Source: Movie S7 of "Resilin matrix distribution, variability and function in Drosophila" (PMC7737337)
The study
Resilin is an elastic extracellular protein matrix in the cuticle of insects. The authors map its precursor protein, Pro-Resilin, in the body of Drosophila melanogaster with a GFP tag, and use RNA interference and Crispr/Cas9 mutations to test what it does in adult flies.

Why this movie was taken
It is the wild-type control for two companion movies of flies homozygous for different pro-resilin mutations, filmed in the same kind of chamber. Several untreated adult flies are free inside one well of a polystyrene multi-well plate closed with a lid; parts of neighbouring wells are also in view. It is an ordinary light recording, apparently with a small digital microscope (the methods list a DNT DigiMicro 2.0 for this group of movies), with no fluorescent marker, so colours report nothing specific. There is a single panel. A small date and clock stamp is printed at the top left; it is hard to read but suggests roughly 25 s of recording. No scale is given.

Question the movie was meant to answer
How do wild-type adult flies move about in the well, and how do they hold their wings?

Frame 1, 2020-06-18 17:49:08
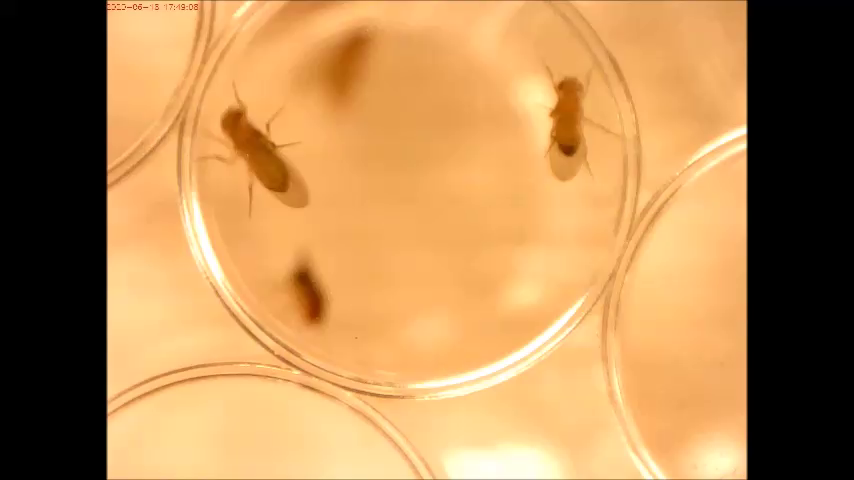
Adult Drosophila move on jointed legs and fly on a single pair of wings, and both depend on cuticle that is stiff in most places but compliant at joints. Resilin supplies much of that compliance: epidermal cells secrete Pro-Resilin, which in insects generally is cross-linked through dityrosines into a rubber-like matrix that stores and returns elastic energy. In the wing hinge, small steering muscles move sclerites to fold or extend the wing, while the large indirect flight muscles drive the beat by deforming the thorax. These untreated flies set the baseline for judging whether loss of Pro-Resilin changes wing posture or locomotion.

Four flies are visible, at different depths in the well. Two are in focus, probably on the surface nearest the focal plane, with legs spread in a supporting stance; the other two are blurred, so their wing posture cannot be judged. Both sharp flies hold their wings folded back along the body, overlapping into one translucent blade that extends past the abdomen, the normal resting position. The smaller one has a dark abdominal tip, suggesting a male, though this is uncertain. A single frame cannot show whether any fly is walking, and nothing here reveals resilin itself.

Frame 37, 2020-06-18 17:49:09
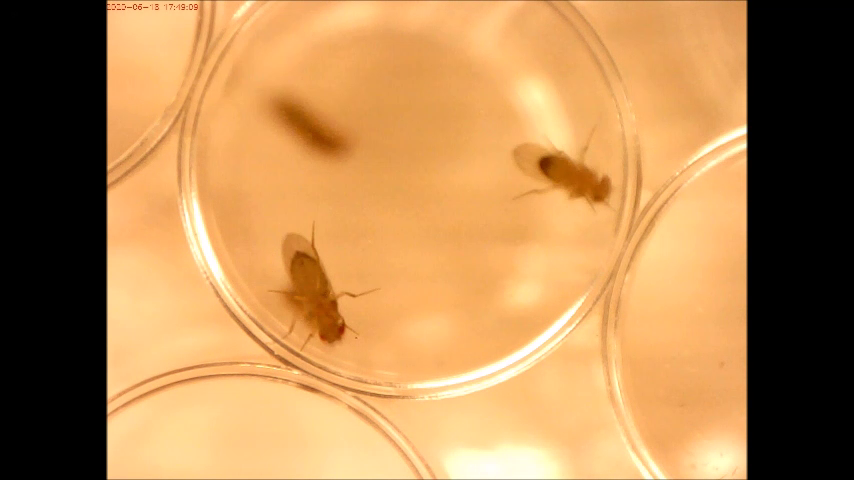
The flies are walking and turning on their legs, with no sign of flight. Within about a second the larger sharp fly swings its head around through roughly half a turn and advances along the well wall, its legs taking new positions as its body rotates. The smaller fly at first stays nearly in place, then pivots toward and past the nearby wall, and the upper blurred fly also turns and moves off. In walking Drosophila generally, thoracic circuits coordinate the six legs, and longer steps on the outer side of a curve help turn the body. Following the wall fits the known edge preference of confined flies, though one second cannot establish it.

Both sharp flies keep their wings folded over the abdomen throughout, so the hinge holds its resting posture during rapid turns. The lower blurred fly did not move until the larger one walked over its position; it is probably hidden at another depth, and contact cannot be judged.

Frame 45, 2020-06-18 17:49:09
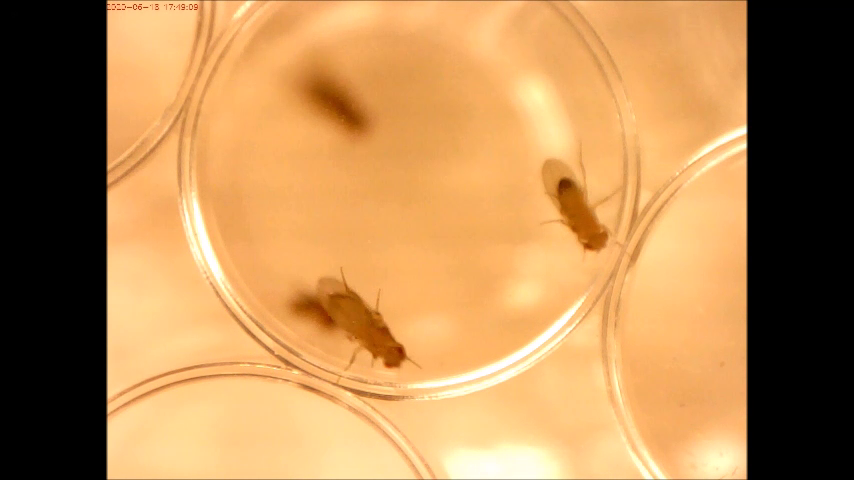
Both sharp flies redirect their walking along the well wall in under a second, turning first and then advancing. The smaller fly, which was heading almost straight at the wall, swings to run more nearly along it. The larger one rotates while its legs shift position, then moves forward on its new heading. Touch and vision probably both guide such steering in confined flies, though neither can be separated here.

The larger fly's leg bases seem to cross in front of its abdomen, so we are probably seeing its underside as it walks inverted beneath the lid. In Drosophila generally, claws and adhesive foot pads hold a fly to smooth surfaces. Its wings, like the smaller fly's, stay folded back.

As the larger fly moves on, the lower blurred fly reappears behind it, supporting the idea that it was hidden at another depth. The upper blurred fly shifts mainly sideways to its body axis, but its steps cannot be resolved.

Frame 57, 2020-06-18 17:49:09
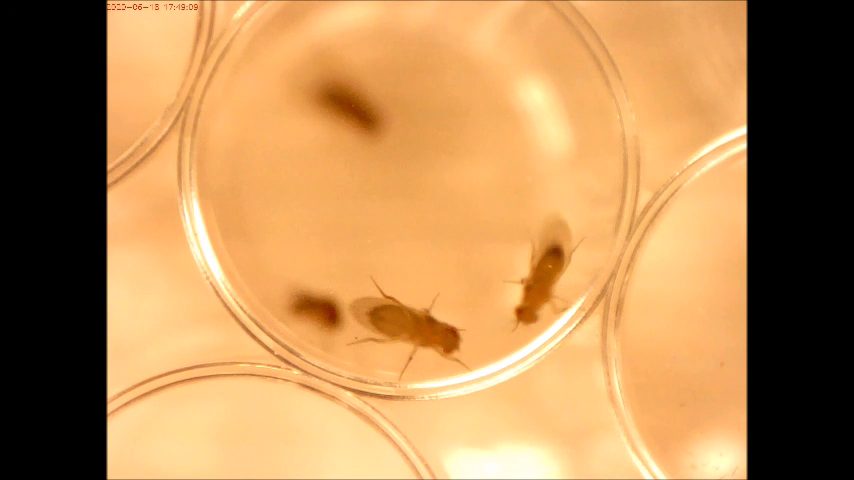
Both sharp flies steer by combining rotation with forward steps, so each body comes round with the curve of the wall as it travels. The smaller fly swings through roughly 50 degrees and advances about two-thirds of its wing-inclusive length. The larger one rotates less and covers less ground. They follow the rim in opposite directions and now nearly face each other, but wall following alone could bring them together, so this is not evidence of social approach.

Midway through the turn, the larger fly extends legs forward and to the side away from the wall, then sets them in a new spread stance. Its leg bases again show across the body, strengthening the inverted-under-the-lid reading. In walking flies generally, some legs hold while others swing.

The lower blurred fly, now fully uncovered, points about 50 degrees away from the direction it held before the larger fly walked over it, so it must have turned while hidden. A shadow or vibration from the fly above could have roused it, but a spontaneous turn cannot be excluded. The upper blurred fly creeps slightly.

Both sharp flies keep their wings folded through the turns, without extension or beating.

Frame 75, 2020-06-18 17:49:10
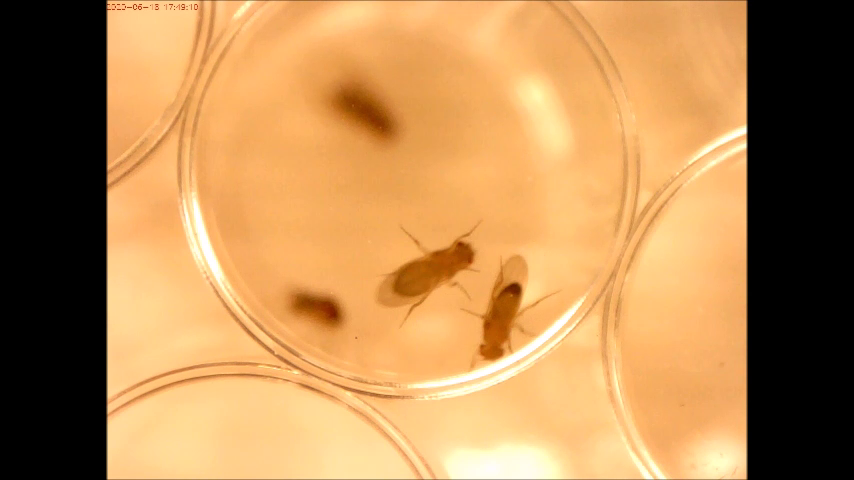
The larger fly breaks away from the wall just after the two flies meet, probably an avoidance turn. It stands almost still with its legs planted while the smaller fly closes in, until their heads nearly touch. Then it pivots abruptly by about 50 degrees, away from both neighbour and wall, and walks into the open well. The timing suggests that sight or touch of the neighbour triggered the turn, although contact cannot be resolved and the wall may contribute. In other work on Drosophila, touch to leg mechanosensory bristles is enough to make a fly walk away.

Legs reach out widely as the larger fly turns, probably shifting support while the body rotates. The smaller fly does not pursue: it turns more directly toward the wall and advances until its head reaches it.

Neither fly extends a wing, so the encounter shows no flight, song or wing threat, and the folded posture survives even this fast pivot. The upper blurred fly creeps forward; the lower one stays put.

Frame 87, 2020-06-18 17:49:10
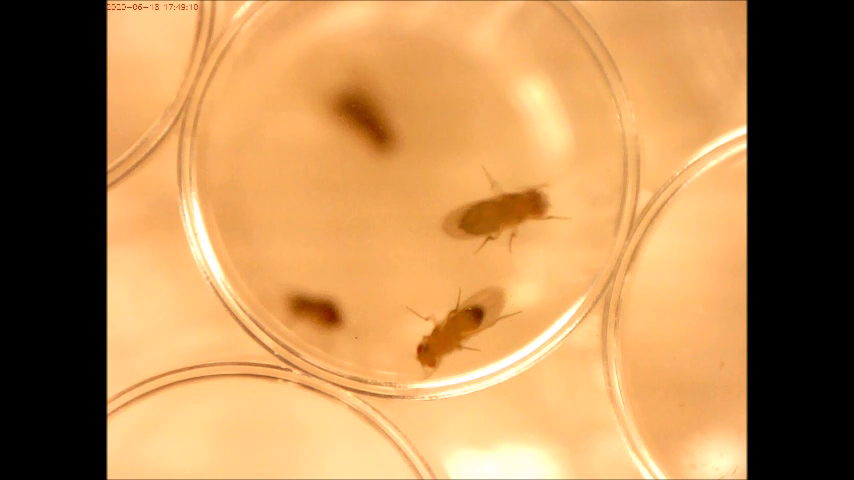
The two flies separate after their encounter, each walking on under its own steering. The larger fly advances about a body length, first holding its outbound heading and then curving back by roughly 20 degrees toward another stretch of wall. Its avoidance turn therefore led to only a short crossing of the open well, with no sustained flight from the neighbour.

The smaller fly, whose head had reached the wall, swings about 30 degrees and walks along the rim, passing behind the larger one. Contact with the barrier probably helped redirect it, with antennae or forelegs as plausible sensors, but vision could do the same.

Legs on both flies alternate between reaching outward and lying closer to the body, consistent with swing and stance, although the sampling cannot resolve a tripod gait. During the close pass, neither fly visibly kicks or spreads a wing; both pairs stay folded over the abdomen. The upper blurred fly pivots slightly, and the lower one hardly moves.

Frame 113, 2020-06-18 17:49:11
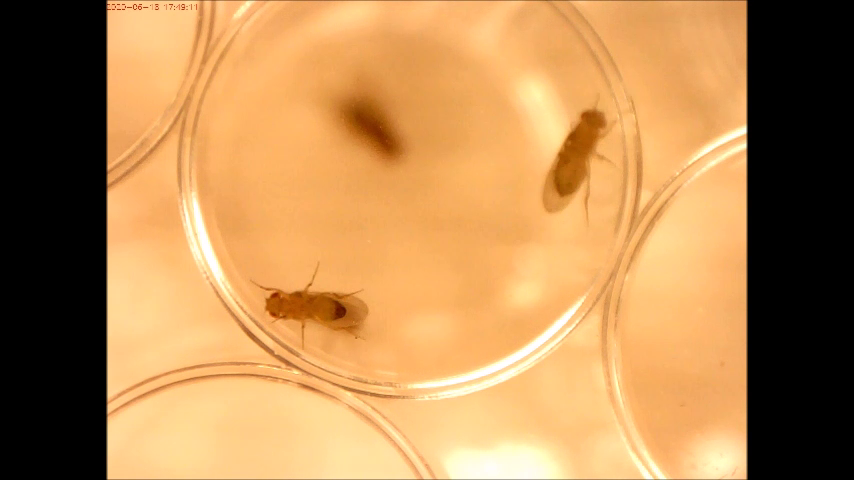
The larger fly steers in two opposite phases as it returns to the wall. It first veers about 35 degrees one way, then reverses and swings by nearly 90 degrees until it runs almost parallel to the rim. The reversal comes as its head nears the barrier, so antennal or foreleg touch, or sight of the edge, probably supplied the cue. Late in the turn, its visible outstretched legs are on the wall side, the outside of the curve, which fits longer outer steps driving the rotation.

The smaller fly turns away from the wall it had been facing and follows the rim for more than a body length, then nearly halts over the lower blurred fly. It crosses that position without swerving, further supporting separation in depth, so the halt need not be a social response.

Both flies keep their wings folded through reversal, walking and stopping. The upper blurred fly only creeps forward slightly.

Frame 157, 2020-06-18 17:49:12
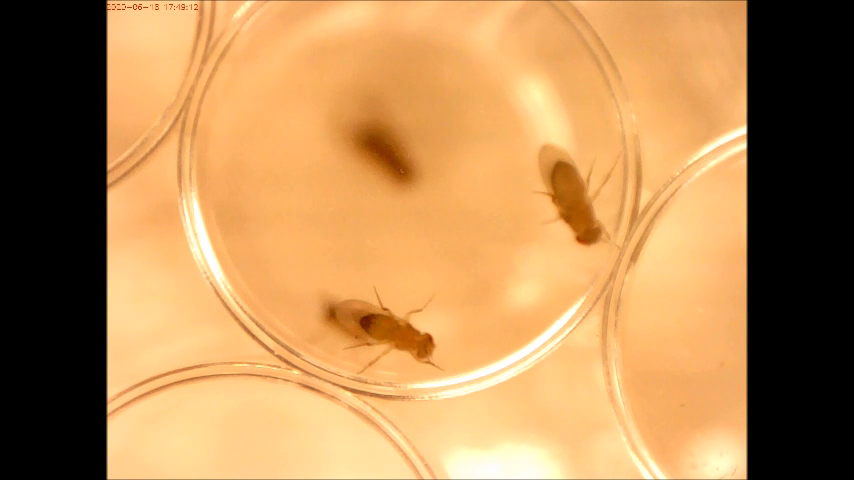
Both sharp flies reverse direction along the rim by turning in toward the wall, ending up walking back the way they came. The larger fly first advances a little, then pivots about 135 degrees toward and past the wall. Its fastest phase swings it through roughly 60 degrees, and its wings and abdomen blur, probably from speed. At the end its long legs again reach out on the outer side of the curve.

The smaller fly sidesteps away from the rim, rotates slightly inward, then swings about 170 degrees the other way and walks off. The two flies are far apart, so separate wall-guided steering is more likely than a social response, and internally generated turns are also possible.

The sidestep uncovers the lower blurred fly about half its own length from where it lay before being covered, so it moved while the smaller fly was above it. When the smaller fly recrosses it, it stays in place. Any response to a fly overhead is therefore not automatic, and spontaneous movement could explain the shift. The upper fly creeps on by about a third of its length.

Even near-about-turns leave both pairs of wings folded, so resting posture withstands the strongest reorientation yet from these two flies.

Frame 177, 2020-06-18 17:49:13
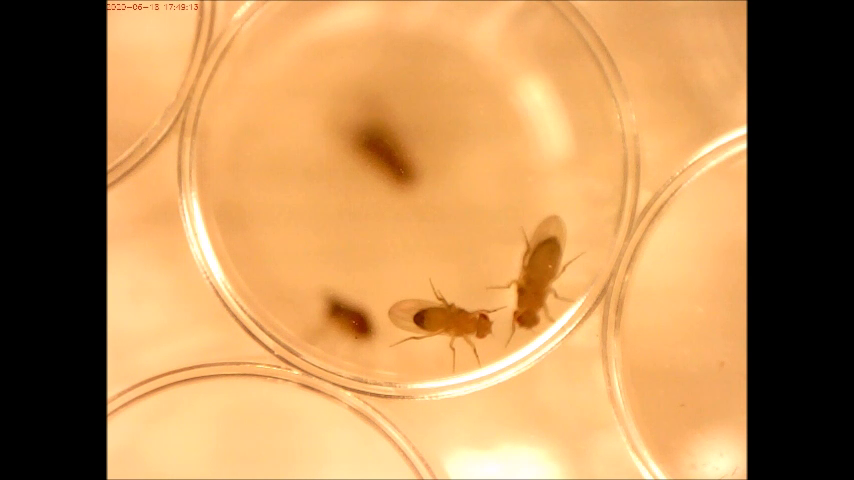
The smaller fly stops walking as the larger one comes along the rim toward it, reversing the roles of their first meeting. It advances about half a body length, turns roughly 20 degrees away from the wall, then stands with its legs fixed for most of the interval. Sight of the approaching neighbour may have triggered the halt; in other Drosophila work, nearby moving objects or flies can make a walking fly pause. A spontaneous stop is also possible.

The larger fly keeps walking, with leg positions changing, and rotates about 40 degrees in total as it follows the curve. Its last turn comes after its head nears the barrier, fitting wall-guided steering rather than pursuit.

The heads end close together, with the smaller fly's foreleg reaching into the gap, but contact cannot be resolved. Neither fly extends a wing, so no courtship song or threat display is evident, and both pairs stay folded. The blurred flies barely move.

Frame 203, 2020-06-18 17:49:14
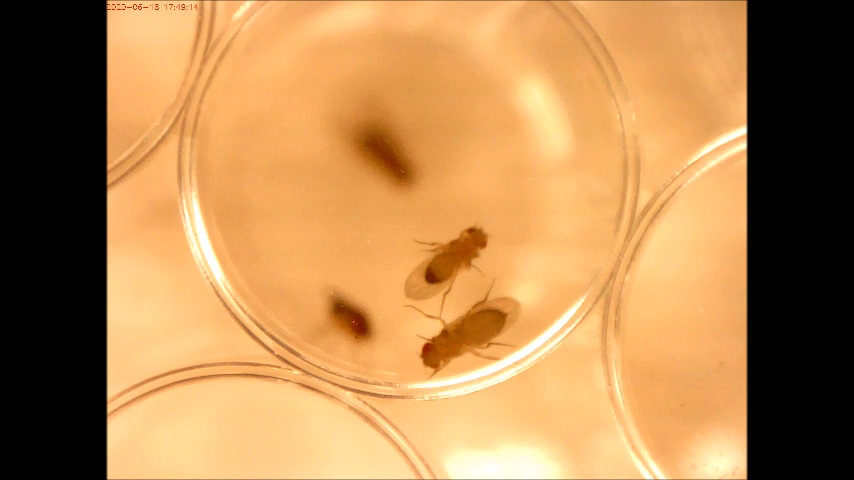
The smaller fly yields to the larger one, backing up before turning away. With the heads almost touching, its foreleg spans the gap and overlaps the larger fly's flank; it then shifts backward by a fraction of a body length while still facing its neighbour. It next swings about 55 degrees away from fly and wall and walks into the open well. Leg touch probably triggered the retreat, though sight could contribute. In other Drosophila work, descending "moonwalker" neurons drive backward walking, and foreleg taste hairs detect contact pheromones, but neither can be seen here.

The larger fly keeps following the rim, turning about 45 degrees with the curve and passing through the space its neighbour leaves. As they pass, the smaller fly's trailing leg overlaps the larger fly's legs, so a kick cannot be told from an ordinary step.

No pursuit or wing extension follows, which argues against courtship. Both pairs of wings stay folded even at this close range, and the blurred flies stay put.

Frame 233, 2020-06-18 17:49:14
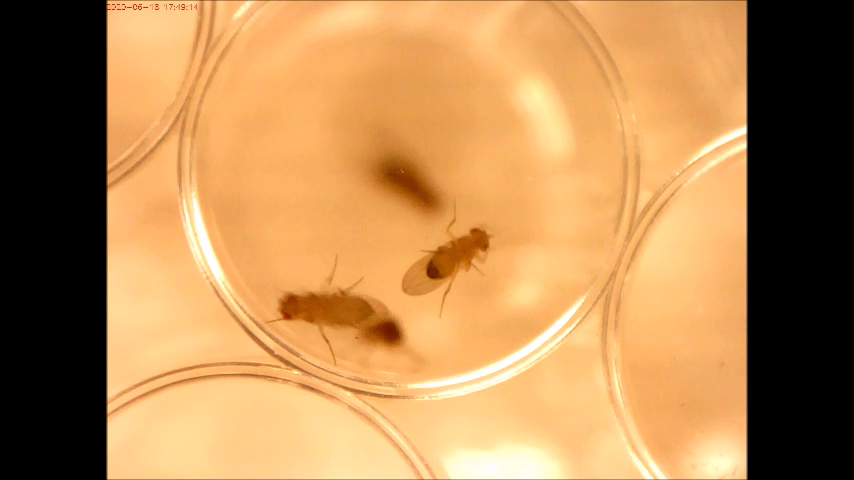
The smaller fly ends its retreat with a halt, while the larger one walks on for about a body length, so their encounter dissolves without pursuit. The larger fly swings toward the wall and away again, ending about 45 degrees round, in line with the curving rim. As it leaves, its trailing hind leg reaches close to the smaller fly's wing tip, with no visible response.

The smaller fly resets its middle and hind legs once, then stands on them while its forelegs reach forward and draw back near the head. It may be grooming or probing the surface; full rubbing strokes cannot be resolved.

The lower blurred fly, motionless for about the last two seconds, shifts by more than half its length as the larger fly passes over it, and its outline starts to shorten, so its body is probably tilting more steeply. This is the third of four passes from which it has emerged turned or displaced. A moving shadow or vibration could have prompted it, but the upper blurred fly also creeps forward by nearly half its length, so a cue shared by both flies, or spontaneous walking, fits as well.

Both sharp flies keep their wings folded.

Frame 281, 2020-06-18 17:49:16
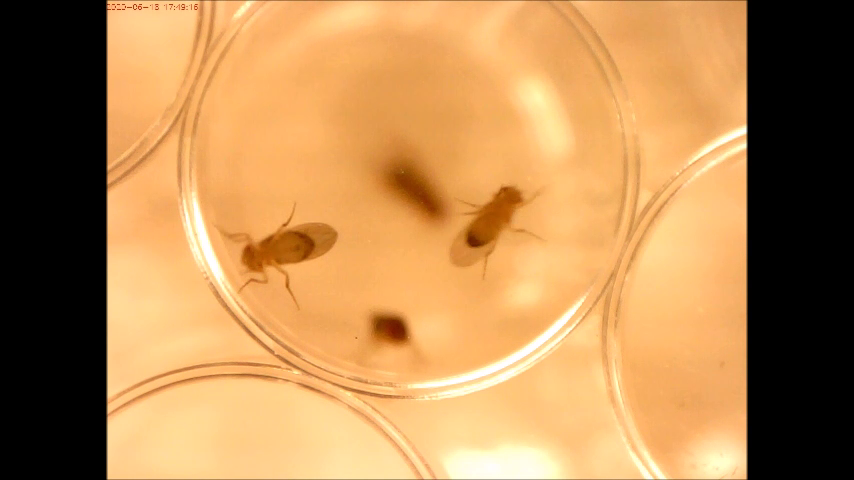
Both sharp flies alternate bursts of walking with pauses, as Drosophila generally do, so stillness here need not mean weakness or a joint defect. The larger fly first leaves the rim's curve and cuts inward, then turns back to face the wall and stops with its legs planted. It restarts with its forelegs reaching to the barrier, then pivots about 35 degrees. Foreleg touch may guide that turn, although it began walking again on its own. Its long, tapered abdomen with a pointed tip suggests a female.

The smaller fly holds its middle and hind legs fixed almost throughout while its forelegs shift near the head, again fitting grooming or probing. It then walks off about two-thirds of a body length, turning roughly 20 degrees. The neighbours are far apart, so an internally generated start is likely.

The lower blurred fly, now uncovered, only pivots slightly; the upper one hardly moves. Both sharp flies keep their wings folded through stopping and restarting.

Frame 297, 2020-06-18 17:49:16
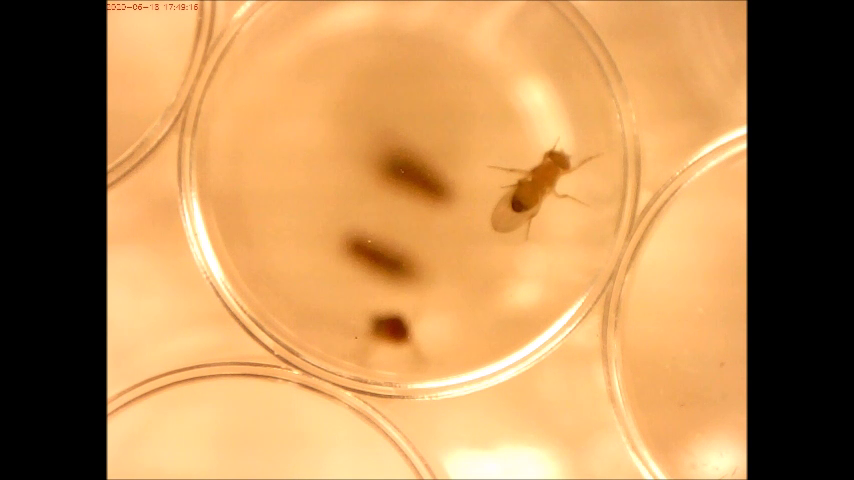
The larger fly leaves the lid and comes to rest at a different depth, the first time a fly in this movie has left its walking surface. It edges toward the wall while still sharply focused, its outline drawing shorter as if the body tilts. It then becomes a faint streak and, within about a fifth of a second, a dark, blurred body about one body length further inward, its axis turned by roughly 30 degrees. The speed fits a jump, short flight or fall, not walking. In other Drosophila work, middle-leg extension powers takeoff, but an inverted fly can also simply release its feet. Wingbeats are not resolved, so flight cannot be claimed.

Its new blur resembles that of the other out-of-focus flies, and it now looks about a fifth shorter, as expected farther from the camera. Both support placing these flies on a deeper surface, probably the floor.

The upper blurred fly pivots about 15 degrees as the newcomer arrives, perhaps responding to movement or vibration. The smaller fly walks about half a body length and halts, wings folded; the larger fly's wing posture can no longer be judged.

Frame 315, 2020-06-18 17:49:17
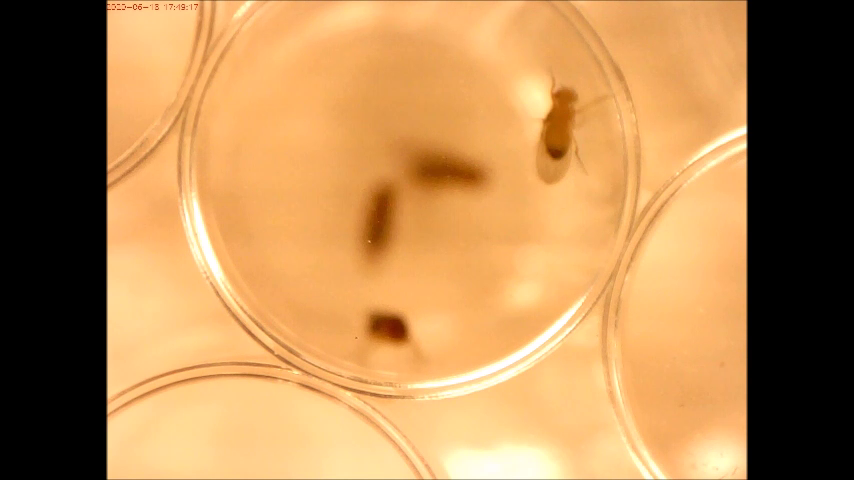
The fly that just changed depth is probably already walking on its new surface, so its descent left its legs working. The middle blurred fly, most likely this newcomer, swings quickly through about 45 degrees, slows, then rotates further to about 75 degrees in all while shifting roughly half a body length. The upper blurred fly moves at the same time, turning about 30 degrees before partly turning back and advancing less than half its length. The newcomer may have roused it, though contact is not visible and a spontaneous bout is possible. The compact fly beside the rim stays put with legs braced; its foreshortened outline suggests it is seen end-on, perhaps clinging to the side wall.

The smaller sharp fly walks toward the wall with a foreleg outstretched, hesitates, then turns about 30 degrees, bringing its path closer to the line of the rim. This again fits touch- or vision-guided edge following. Its wings stay folded; those of the blurred flies cannot be judged.

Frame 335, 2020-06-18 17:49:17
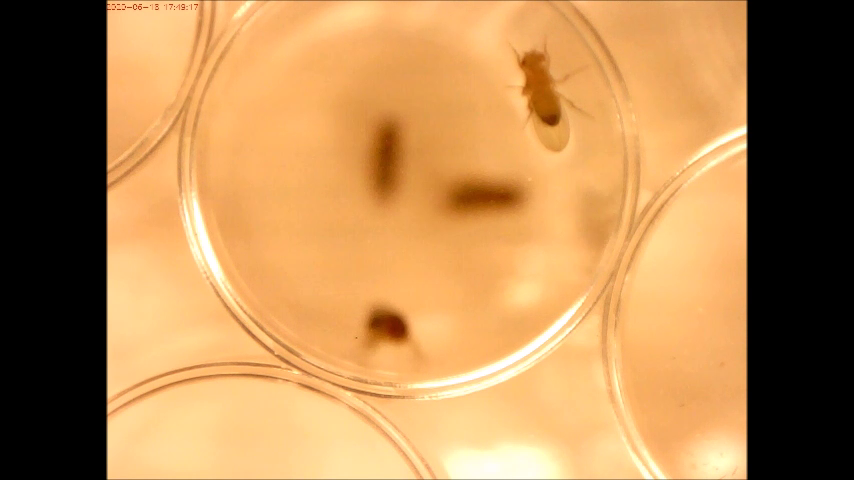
The two flies on the deeper surface pass close to each other and separate. The middle one, probably the newcomer, walks toward its neighbour, slows when their blurred ends nearly meet, then moves on roughly two-thirds of a body length in all, crossing the space the other has vacated. The upper fly pivots about 15 to 20 degrees and moves off by roughly half a body length. Sight or touch may have made it give way, but it was already shifting as the gap closed and contact cannot be resolved. The newcomer's sustained progress strengthens the view that its descent did not impair walking.

The smaller sharp fly walks somewhat under half a body length, turning roughly 25 degrees with the curve of the rim, then stops with its legs planted. This is another walking bout followed by a pause, with no neighbour close enough to explain the stop easily. Its wings remain folded through the turn and halt. The compact fly beside the rim adjusts its posture only slightly, still braced on its legs.

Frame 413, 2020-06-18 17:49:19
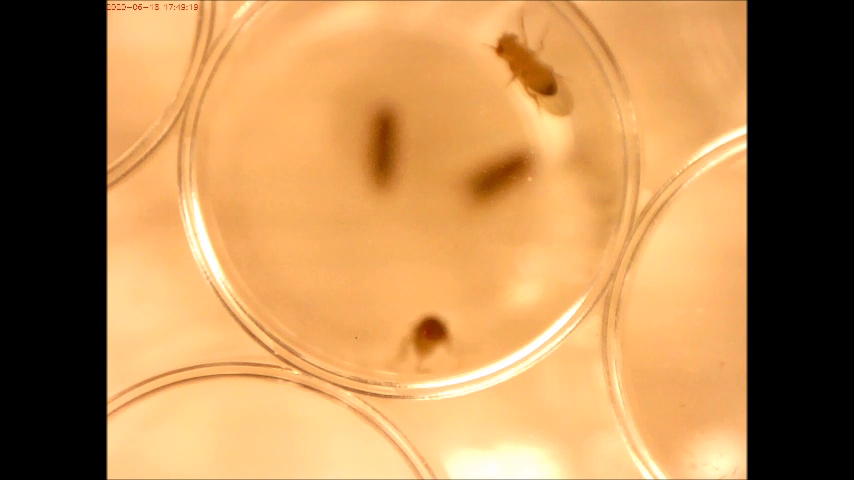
The flies mostly settle into pauses after short walking bouts, while the compact fly beside the rim now does the most sustained travelling. It sidles along the wall by roughly half a body length, slowing toward the end, with its legs changing position. It keeps its foreshortened, end-on outline throughout, which strengthens the view that it clings to the side wall. Foot pads and claws probably hold it there, but they cannot be resolved.

On the deeper surface, the probable newcomer creeps a small fraction of its length early on and then stays almost still, barely changing its heading. Its neighbour, the deep fly present from the start, turns about 30 degrees and shifts about a quarter of its length at the same stage, then also stops. They are no longer close, so neither stop needs a social cause.

The smaller sharp fly moves forward and turns about 15 degrees, pauses for more than a second, then turns slightly further away from the nearby rim, with legs on the wall side stretched out. Its wings stay folded throughout, so it again combines intermittent walking with a stable resting wing posture.

